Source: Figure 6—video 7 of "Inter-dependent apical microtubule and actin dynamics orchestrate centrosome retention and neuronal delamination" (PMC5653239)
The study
The authors electroporate chick embryo neural tubes with fluorescent markers, culture transverse spinal cord slices, and film single cells to ask how actin and microtubules behave as newborn neurons leave the neuroepithelium, with and without drugs.

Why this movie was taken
It is the vehicle control (H2O) for slices treated with ML-7, which was used to inhibit acto-myosin constriction. The cells express Neurog2, to promote neuronal differentiation, with a green nuclear label; EMTB-GFP (green), which binds microtubules; and mKate2-GPI (red), which marks the cell membrane. Frames are maximum intensity projections of deconvolved wide-field stacks, taken every 10 min; the printed clock runs from 0 to 370 min. There is a wide left panel and a narrower right panel, which appears to be an enlargement of part of the left one, though the caption does not say so. No scale bar is visible, and the caption does not state the orientation.

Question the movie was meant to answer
Without the drug, how do the microtubule label and the shape of the cell change over time, if at all, and where in the cell?

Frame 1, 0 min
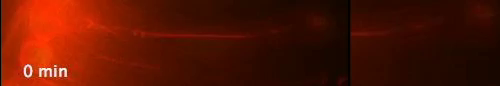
The system is the embryonic chick spinal cord neuroepithelium, where a cell destined to become a neuron still spans much of the wall through a long, thin apical process. In this tissue such cells are known to be anchored at the ventricle by adherens junctions backed by an acto-myosin cable, with the centrosome and microtubules close to the tip. To leave, a newborn neuron constricts and sheds its apical tip (apical abscission), then withdraws the process toward its cell body, which lies nearer the basal side. Neurog2 pushes cells into this program. ML-7 blocks myosin light chain kinase, so this water-treated slice gives the baseline for how microtubules and cell shape behave when myosin can contract.

At the start, one slender process is already drawn out from a crowded, mKate2-GPI-rich region, probably overlapping basal cell bodies. Its membrane is brightest along the middle, has a small swelling nearer the crowded end, and fades toward a faint patch at the far end, which may be the ventricular surface. The process therefore seems extended, with no retraction to judge yet, but its attachment is not resolved. EMTB-GFP cannot be separated from the strong membrane signal along it, so microtubule organisation is still undetermined.

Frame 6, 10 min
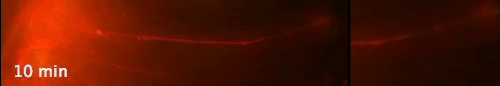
The differentiating cell still keeps its apical process extended, and the process can now be followed almost without a break from the crowded cell-body region to the faint distal patch. This strengthens the idea that the patch is the process's own apical end, probably at the ventricular surface, although a junction is still not resolved. The membrane of the far segment has become easier to trace without the process clearly lengthening, so a small change in focus or tissue tilt is more likely than outgrowth.

The process bends where its bright shaft meets this thinner segment, and mKate2-GPI is locally stronger there. That could be a slight thickening or folded membrane; nothing has pinched off. Nearer the cell bodies, the earlier swelling now looks like a few small beads, with a brighter spot further basally, possibly membrane cargo or varicosities. Neither abscission nor withdrawal is visible, and EMTB-GFP still shows no distinct microtubule pattern.

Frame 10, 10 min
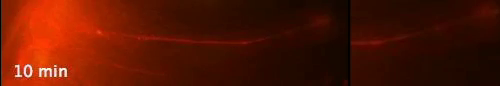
The cell has not moved on from its 10 min state: the printed clock has not advanced, so this is the same time point shown again rather than a new observation of the tissue. The apical process still runs from the crowded cell bodies through its bend to the faint distal patch, with the beads and the mKate2-GPI-rich bend in the same places, and EMTB-GFP still shows no distinct pattern. The sameness therefore cannot be read as evidence that the process is stably anchored or that myosin is inactive; that needs the next 10 min sample.

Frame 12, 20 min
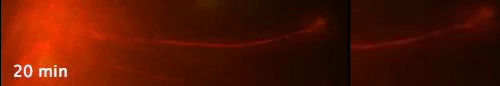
The differentiating cell still holds its apical process at full reach, and that process now ends in a recognisable structure. The faint distal patch has resolved into a small, widened tip, continuous with the shaft and rich in mKate2-GPI, which strengthens the view that it is the cell's own apical ending. The tip lies almost where the patch was, so the sharper view probably comes from focus or tissue tilt rather than growth. No narrowing or gap separates it from the shaft, so abscission is not visible, though its junctions are not labelled.

The bend has relaxed into a smooth curve and its brighter spot has gone, so the possible thickening or fold noted there was transient, not a developing constriction. The beads nearer the cell bodies have also become less distinct, which fits either moving membrane cargo or a focus change. EMTB-GFP still reveals no separate microtubule pattern in the process.

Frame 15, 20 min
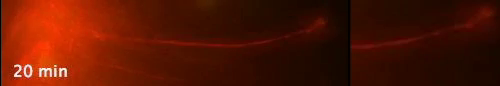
The differentiating cell is still at its 20 min state: the clock has not advanced, so this is the same sample shown again and says nothing about whether the process is stable or myosin is active. The process still runs from the crowded cell bodies to its widened, mKate2-GPI-rich tip.

One detail qualifies the earlier description of a smooth distal shaft. The membrane there is uneven, with a short brighter segment followed by a dimmer stretch before the tip. This could be a small varicosity, membrane cargo or a section slightly out of focus. The dim stretch remains continuous, so it is not evidence of a constriction or abscission site. A second, fainter process also leaves the crowded region alongside this one, probably from a neighbouring labelled cell. EMTB-GFP still cannot be distinguished along the shaft.

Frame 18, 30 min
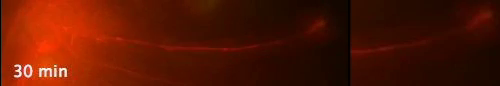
The differentiating cell's apical process has almost lost visible continuity just below its tip. The subapical membrane, traceable at 20 min, now fades into a dim stretch barely above background, while the mKate2-GPI-rich tip stays where it was. A neck thinning before apical abscission would look like this, with myosin free to contract in this vehicle control. However, the shaft has also shifted sideways and the same region was already uneven, so part of the process leaving focus is equally plausible. Separation is not established: the shaft has not clearly drawn back toward the cell body. Later samples showing a persistent gap and a withdrawing shaft end would favour abscission.

Nearer the cell bodies, bead-like membrane spots are distinct again, and another spot marks the middle of the shaft. These are probably varicosities or membrane cargo, though focus could contribute. EMTB-GFP remains unresolved in the process, so whether microtubules still cross the dim stretch is unknown.

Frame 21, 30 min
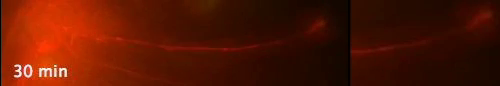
The differentiating cell is still at its 30 min state: the clock has not advanced, so this is the same sample shown again. The persistence of the dim stretch below the apical tip therefore cannot be counted as evidence for abscission, nor the unmoved shaft as evidence against withdrawal.

A very faint trace of mKate2-GPI seems to run from the fading shaft toward the tip. A thin membrane neck may therefore still join them, or that part of the process may simply lie out of focus. The distal part of the tip has a slightly mixed hue that could reflect some EMTB-GFP there, as expected if microtubules gather near the apical centrosome. It is too weak to separate from the membrane label and background, so microtubule organisation remains unresolved.

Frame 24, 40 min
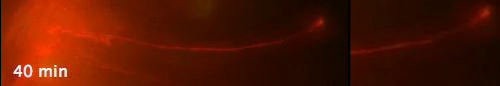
The differentiating cell is still joined to its apical tip: a faint but traceable membrane again links the shaft to it, so the dim stretch at 30 min was probably a focus effect or a thin, intact neck, and the case for abscission there weakens. The shaft has not withdrawn toward the cell body.

The tip itself has become more compact, with mKate2-GPI concentrated at its outermost end where it was elongated and diffuse before. Acto-myosin narrowing of the apical endfoot could gather membrane this way, but sharper focus or a change in tilt would look similar, and one 10 min step cannot separate them. The tip's core has a slightly mixed hue, which leaves open some EMTB-GFP near the presumed centrosome, but bright membrane label could also produce it.

Nearer the cell bodies, the beads have given way to a small irregular membrane cluster with short side projections, perhaps a remodelling varicosity or contact with a neighbour. Microtubules along the shaft remain unresolved.

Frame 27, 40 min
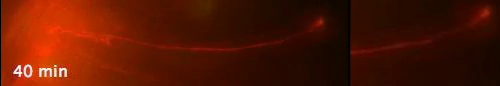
The differentiating cell is still at its 40 min state: the clock has not advanced, so this is the same sample shown again. The unchanged tip and shaft say nothing new about anchorage or myosin activity.

The subapical link does deserve a more careful description. The well-labelled shaft ends rather abruptly at a small membrane spot, and only a very faint strand carries on from there to the broader base of the apical tip. This step could mark where the process narrows into a thin neck, or simply where it leaves the sharpest focus. The strand and the shaft end look less dominated by mKate2-GPI than the tip does, which leaves room for a little EMTB-GFP, and so for microtubules running toward the tip. The signal is too close to background to claim that. If the next samples keep the step in the same place while the strand fades, a neck becomes more likely than focus.

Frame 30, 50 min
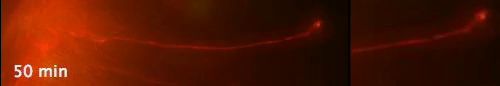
The differentiating cell is clearly still attached to its apical tip: mKate2-GPI now runs along the whole subapical segment, across the stretch where only a faint strand was visible at 40 min. The step seen there therefore did not develop into a persistent neck, and focus is now its likelier explanation. Abscission has not occurred.

The tip has condensed further, from an elongated ending into a small rounded, membrane-rich knob, with a bend in the process just below it. Continued compaction over two samples makes real remodelling of the endfoot more plausible, perhaps by acto-myosin constriction, although sharper focus would also tighten it. The knob sits very slightly closer to the cell bodies, but the shaft bends rather than straightening, so tissue movement could account for this as easily as early withdrawal.

The irregular cluster nearer the cell bodies has shrunk to a small spot with one faint side projection, so most of its projections were short-lived or left focus. EMTB-GFP remains inseparable from the membrane label, even in the bright knob.

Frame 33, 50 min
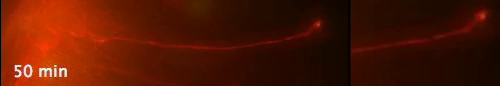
The differentiating cell is still at its 50 min state: the clock has not advanced, so this is the same sample shown again. The unchanged knob and bent process therefore say nothing new about anchorage, contraction or withdrawal.

One detail refines the earlier description. The membrane label along the subapical shaft is not quite uniform, because a very short dim notch separates two brighter segments some way below the tip. The segments line up on either side of it, so uneven membrane or a slight focus dip is more likely than a cut, but it is a place to watch for a neck. Nearer the cell bodies, the small spot and its faint side projection are unchanged.

The knob's core is paler than its rim, which could mean EMTB-GFP near the presumed centrosome or simply very bright membrane label.

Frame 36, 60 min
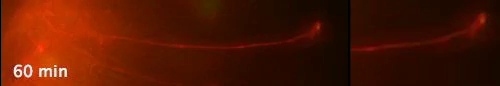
The differentiating cell keeps its apical process attached and extended, but its endfoot has opened out again. The compact knob of 50 min is now an elongated, wedge-shaped ending, and its mKate2-GPI-labelled membrane widens where the shaft joins, with a short spur at that corner. The earlier compaction was therefore not steady progress toward abscission. The endfoot is probably flexible, with its membrane spreading or folding as cortical tension varies, though a tilted tip seen from another angle would look similar. Sub-apical lateral protrusions are known on endfeet in this tissue (PMC8995095), so the spur could be one of these.

The short dim notch below the tip has filled in, so it was not a developing neck. The tip's outermost end has barely moved, which argues against withdrawal.

The tip's core looks slightly more mixed in hue where its membrane label has dimmed, but its share of EMTB-GFP signal is no clearer than at 30 to 40 min, so gathering of microtubules near the presumed centrosome is still not shown. The small membrane spot nearer the cell bodies has mostly faded, consistent with transient cargo or focus.

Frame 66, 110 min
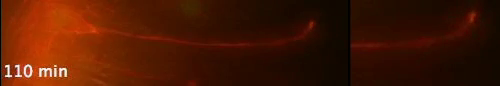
The differentiating cell spends this interval reshaping the zone just below its apical tip, but does not visibly shed the tip. From 70 to 100 min the wedge-shaped endfoot resolves into a compact knob joined to the shaft at a sharp corner by a much dimmer link. Because this lasts several samples, a narrowed subapical neck is more credible than before, perhaps squeezed by acto-myosin. By 110 min the corner has relaxed into a dim but traceable curve, so the shape is reversible, or tilt and focus contributed; completed abscission is not supported.

The tip creeps toward the cell bodies by about 3% of the process's length. A blurred green-labelled neighbouring signal moves more than twice as far the same way, so a rigid drift does not carry both. The neighbour may be migrating on its own, while the creep could be slight shortening of the process or bowing of the ventricular side. The tip's share of EMTB-GFP stays within the low range seen since 20 min, so microtubule gathering there is not yet shown.

Near the cell bodies, a bright branched membrane node appears by 100 min and persists, possibly where the process meets its soma or crosses a neighbour.

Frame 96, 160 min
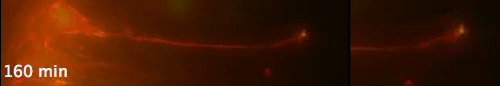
The differentiating cell is concentrating microtubules in its apical tip while staying attached. The share of EMTB-GFP at the tip steps up at 120 min, first in the part of the endfoot nearest the shaft, and again at 150 to 160 min, when a small spot has clearly mixed hue and mKate2-GPI dominates just below it. The EMTB-GFP contribution itself rises while the membrane signal stays about level, so local enrichment, probably around the centrosome, explains this better than membrane loss unmasking old label. The shaft also shows more EMTB-GFP at 160 min, faintly.

A short spur below the tip, visible from 120 min, blends into a broader membrane-labelled base by 160 min, suggesting endfoot remodelling, perhaps by acto-myosin or as a sub-apical lateral protrusion, known on these endfeet (PMC8995095). The base still joins the shaft, so nothing has been shed.

The terminal hook straightens as the tip shifts sideways and slightly toward the soma. The cell's own nucleus does not move somawards, so whole-slice drift cannot explain this; tension along the process or sliding of the endfoot could.

The branched node now appears to be where the process leaves a tapered soma with a green-labelled nucleus. Short membrane projections nearby come and go.

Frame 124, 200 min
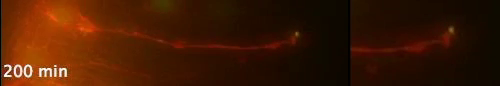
The differentiating cell keeps a compact microtubule-rich spot at its apical tip while the process just below it thickens. The mixed-hue spot persists in every sample, distinct from the mKate2-GPI-rich base beside it by 190–200 min, so lasting EMTB-GFP enrichment, probably around the centrosome, is well supported. At 180–190 min the shaft on the soma side of the swelling also carries EMTB-GFP above its earlier level, so microtubules probably run along the process too; the signal varies between samples, partly with focus. The tip meets its base at a sharp corner but remains joined, so abscission is still not visible.

A subapical swelling appears by 170 min and stays almost in place while the tip creeps toward the soma, slightly shortening the segment between them. Membrane or cytoplasm may be collecting there as the end is squeezed by acto-myosin. The cell's nucleus does not move away from the tip, so the process is shortening slightly or its ventricular end is being carried inward, rather than the whole slice drifting.

At the soma, a broad membrane flap spreads beside the process base at 190 min and is gone by 200 min, probably a short-lived, actin-driven protrusion. By then the soma's taper has shortened basally and a new thickening marks the mid-shaft, perhaps displaced membrane or cargo.

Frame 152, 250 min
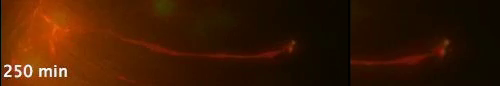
The differentiating cell is now narrowing the link between its process and its endfoot. From 210 to 230 min the subapical swelling flattens into a smoother shaft, so it was not a fixed store of trapped membrane. At 240 min the endfoot gathers into a compact, mKate2-GPI-rich knob, and a dim gap separates it from a tapered shaft end. By 250 min a faint strand spans the gap, so a thin neck fits better than completed abscission. Acto-myosin constriction could produce this, although similar necks have relaxed before.

The EMTB-GFP-enriched spot stays beyond the knob, strongest at 210 min and dimmer by 240–250 min. The faint EMTB-GFP in the shaft, present at 210 and 230 min, also falls to its early level by 250 min. Microtubules may be redistributing, or both may be leaving focus. A second pale point on the knob's edge is bright, but its hue is close to that of membrane label alone, so it does not yet mark microtubules.

The tip creeps only slightly somawards while the cell's nucleus stays in place. At the soma, the broad process base gives way to short branched projections, suggesting continued membrane remodelling there.

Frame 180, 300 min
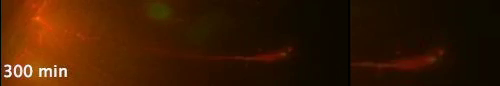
The differentiating cell moves its microtubule-rich spot to the shaft side of its tip and may now be starting apical abscission. The neck of 240–250 min refilled by 260–270 min, when the endfoot and shaft formed one continuous taper, so that narrowing was again reversible. EMTB-GFP, until then strongest at the outermost point, is also enriched just below it at 260 min and along the taper at 270–280 min. At 290 min the knob is gone, the distal shaft is thicker and blunter, and one compact EMTB-GFP-rich spot caps it, with only a faint remnant at the old outer point. By 300 min a dim gap separates the shaft end from a small mKate2-GPI-rich particle at that outer point, whose hue is now mostly that of membrane.

In this tissue, newborn neurons are known to shed the apical tip with most of its ciliary membrane (PMC7252506, PMC7892903) but keep the centrosome, and transfer of the spot to the shaft side before separation fits that. The shaft end has drawn back only slightly, and an unseen thin neck could remain, so separation is provisional.

The shaft behind the swelling shows EMTB-GFP above membrane level at 300 min, so microtubules probably extend there. The capping spot itself is already weaker. Toward the soma the process fades into isolated fragments, probably from focus loss or membrane beading.

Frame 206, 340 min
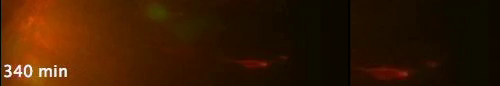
The differentiating cell has probably shed its apical tip and begun to withdraw. Between 300 and 320 min the shaft end and the mKate2-GPI-rich particle beyond it barely separate, and the signal between them stays above background. The shaft end then pulls back modestly by 330 min and abruptly by 340 min, when the distance between them doubles within 10 min and the gap darkens almost to background. The dimming particle lags near its old position, and a neighbouring cell's green-labelled nucleus hardly moves, so uniform drift cannot explain this. It makes the separation called provisional at 300 min much firmer, although a faint tail on the particle leaves room for a thin membrane tether.

A pale, bright spot retracts with the shaft end, but its EMTB-GFP share is falling: slightly above membrane level at 310 min, and indistinguishable from it by 330–340 min. At 320–330 min the particle has the more mixed hue. Microtubule retention on the neuron's side is therefore not confirmed here, and some microtubule label may be left in the particle.

The link between swelling and end thins at 330 min, when the swelling shows a rim around a dimmer core, then shortens until the two form one blunt body. The end is thus withdrawing faster than the swelling, perhaps through local contraction or release of tension. The rest of the process fades, perhaps out of focus.

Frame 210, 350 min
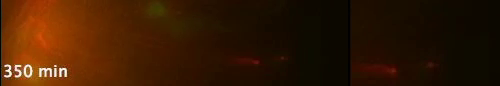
The newborn neuron keeps withdrawing its process and leaves its former apical tip behind, so abscission is now the best reading of this cell. In 10 min the shaft end moves clearly toward the soma while the mKate2-GPI-rich particle stays almost in place, widening the gap between them by about a quarter, half the increase of the previous 10 min. A neighbouring cell's green-labelled nucleus moves far less along the process, so tissue drift cannot explain this. The gap is as dark as the surrounding tissue, which weakens the case for a membrane tether, although a very thin one could go undetected.

A bright spot still caps the retreating end, but its hue is that of membrane label, so it does not show whether EMTB-GFP-labelled microtubules stay with the neuron. The centrosome itself is unlabelled. The particle remains compact rather than fading away, so the shed membrane probably persists at the apical side.

The blunt swelling behind the spot has become slimmer and dimmer, and its rim is no longer distinct. Its contents may be spreading back along the process as tension is released, but focus loss could contribute.

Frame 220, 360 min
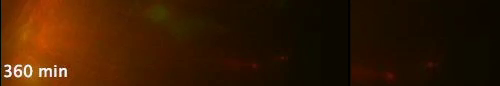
The newborn neuron keeps drawing its process away from the shed tip, but much more slowly than in the previous 10 min. The shaft end moves only slightly somawards, and the mKate2-GPI-rich particle stays put at its old brightness. This is withdrawal after abscission rather than a whole-slice shift, because a neighbouring cell's green-labelled nucleus drifts slightly the opposite way, toward the particle. The shaft end also moves sideways by about as much as that nucleus, so that part probably reflects deeper tissue sliding past the apical side. The slowing may mean that tension released at separation is largely spent, although one interval cannot show this.

The shaft behind the end fades to a diffuse haze, leaving the terminal spot almost isolated. Membrane near the cell bodies blurs too, so focus loss is likelier than the process breaking up. The spot is dimmer and shows no EMTB-GFP beyond membrane level, so retention of microtubules around the centrosome cannot be judged here.

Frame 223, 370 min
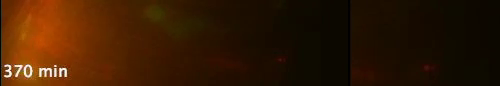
The newborn neuron has probably drawn its process back further from the shed tip, but its leading end can no longer be followed. The compact terminal spot that capped the shaft at 360 min is gone. Only a diffuse mKate2-GPI haze remains, reaching further toward the soma than before. The apical particle stays compact and about as bright, so bleaching or a general loss of signal does not explain the spot's disappearance; the end more likely left focus or its membrane dispersed. The particle and a neighbouring cell's green-labelled nucleus both shift slightly somawards, so some of the haze's movement is tissue drift.

The fate of the microtubules, and of the presumed centrosome, is unresolved at the end, because no EMTB-GFP above membrane level remained on the shaft end before it was lost. Over the whole movie, this vehicle-treated cell repeatedly narrowed its subapical process, gathered EMTB-GFP at its tip, shifted that spot to the shaft side, then separated from its tip and withdrew. Myosin's role needs the ML-7 comparison.

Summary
In the spinal cord neuroepithelium, a newborn neuron is known to leave the ventricle by constricting and shedding its apical tip, then withdrawing its process while keeping its centrosome. This Neurog2-expressing cell probably followed that sequence. From 0 to 280 min its long apical process stayed extended while its endfoot changed shape repeatedly, from an elongated ending (30 min) to a knob (50 min) to a wedge (60 min). The subapical segment narrowed at 70–100 and 240–250 min and refilled each time. The tip crept toward the soma by roughly a tenth of the process's length between 60 and 250 min. The cell's own nucleus, visible from about 100 to 290 min, did not move with it, so the process shortened slightly or its ventricular end moved inward. EMTB-GFP gathered in the tip from 120 min and formed a distinct spot from 150 min. At 260–290 min that spot shifted from the outermost point to the shaft side, leaving a membrane-rich particle beyond it. The shaft end then withdrew, mostly at 330–350 min, leaving the particle behind. By 370 min only haze remained of the process.

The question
The movie answers most of it. Cell shape: without ML-7, the endfoot and subapical process remodel, then the process separates from its tip (dim gap from 300 min, dark by 340–350 min) and withdraws. The microtubule label changes mainly at the apical end: not distinct from membrane until 110 min, rising at 120 min, strongest around 210 min, moved to the shaft end by 290 min, weak at 300–310 min, and no longer separable from membrane on the shaft end from about 330 min. The shaft also shows faint EMTB-GFP at 160–240 min and 300 min, varying between samples. Retention on the neuron's side is thus supported at 290–300 min but not followed through withdrawal. One control cell cannot show that myosin drives these changes. In the paper's ML-7 movie, the EMTB-GFP-rich tip stays at the end of the process through 380 min with no comparable withdrawal, which fits a need for myosin but is also a single example.

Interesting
1. Subapical narrowing reversed before separation (70–110 and 240–270 min). Abscission may need a threshold, with failed attempts first. Confidence is moderate to low, because tilt and focus can mimic necks. Fast three-dimensional imaging with myosin and N-cadherin reporters would test whether each narrowing is a contraction pulse and whether junction loss makes the last one final.

2. The EMTB-GFP spot left the outermost tip before the process withdrew (260–290 min). The centrosome and its microtubules may be drawn to the neuron's side first, so the order protects them from being shed. In two of the paper's other movies without cytoskeletal drugs, an EMTB-GFP spot likewise sits at the shaft end around separation. Confidence is moderate for the shift, low for the centrosome. A centrosome marker imaged with EMTB-GFP and membrane would test it.

3. Withdrawal was uneven: little movement at 300–320 min, the gap doubling at 330–340 min, growing by a quarter at 340–350 min and slowly by 360 min. A residual tether may have held the end until it gave way and released tension; signal in the gap stayed above background until 330 min, though blur could cause that. Confidence is moderate for the timing, low for the cause. Laser-cutting the neck and comparing recoil, with and without ML-7, would test this.

4. The shed particle stayed compact through 370 min and had a more mixed hue than the shaft end at 320–330 min. It may persist apically and carry some microtubule label. Confidence is fairly high for persistence, low for microtubules. Separate-channel imaging with centrosome and apical-membrane markers, followed for longer, would show its contents and whether neighbours engulf it.

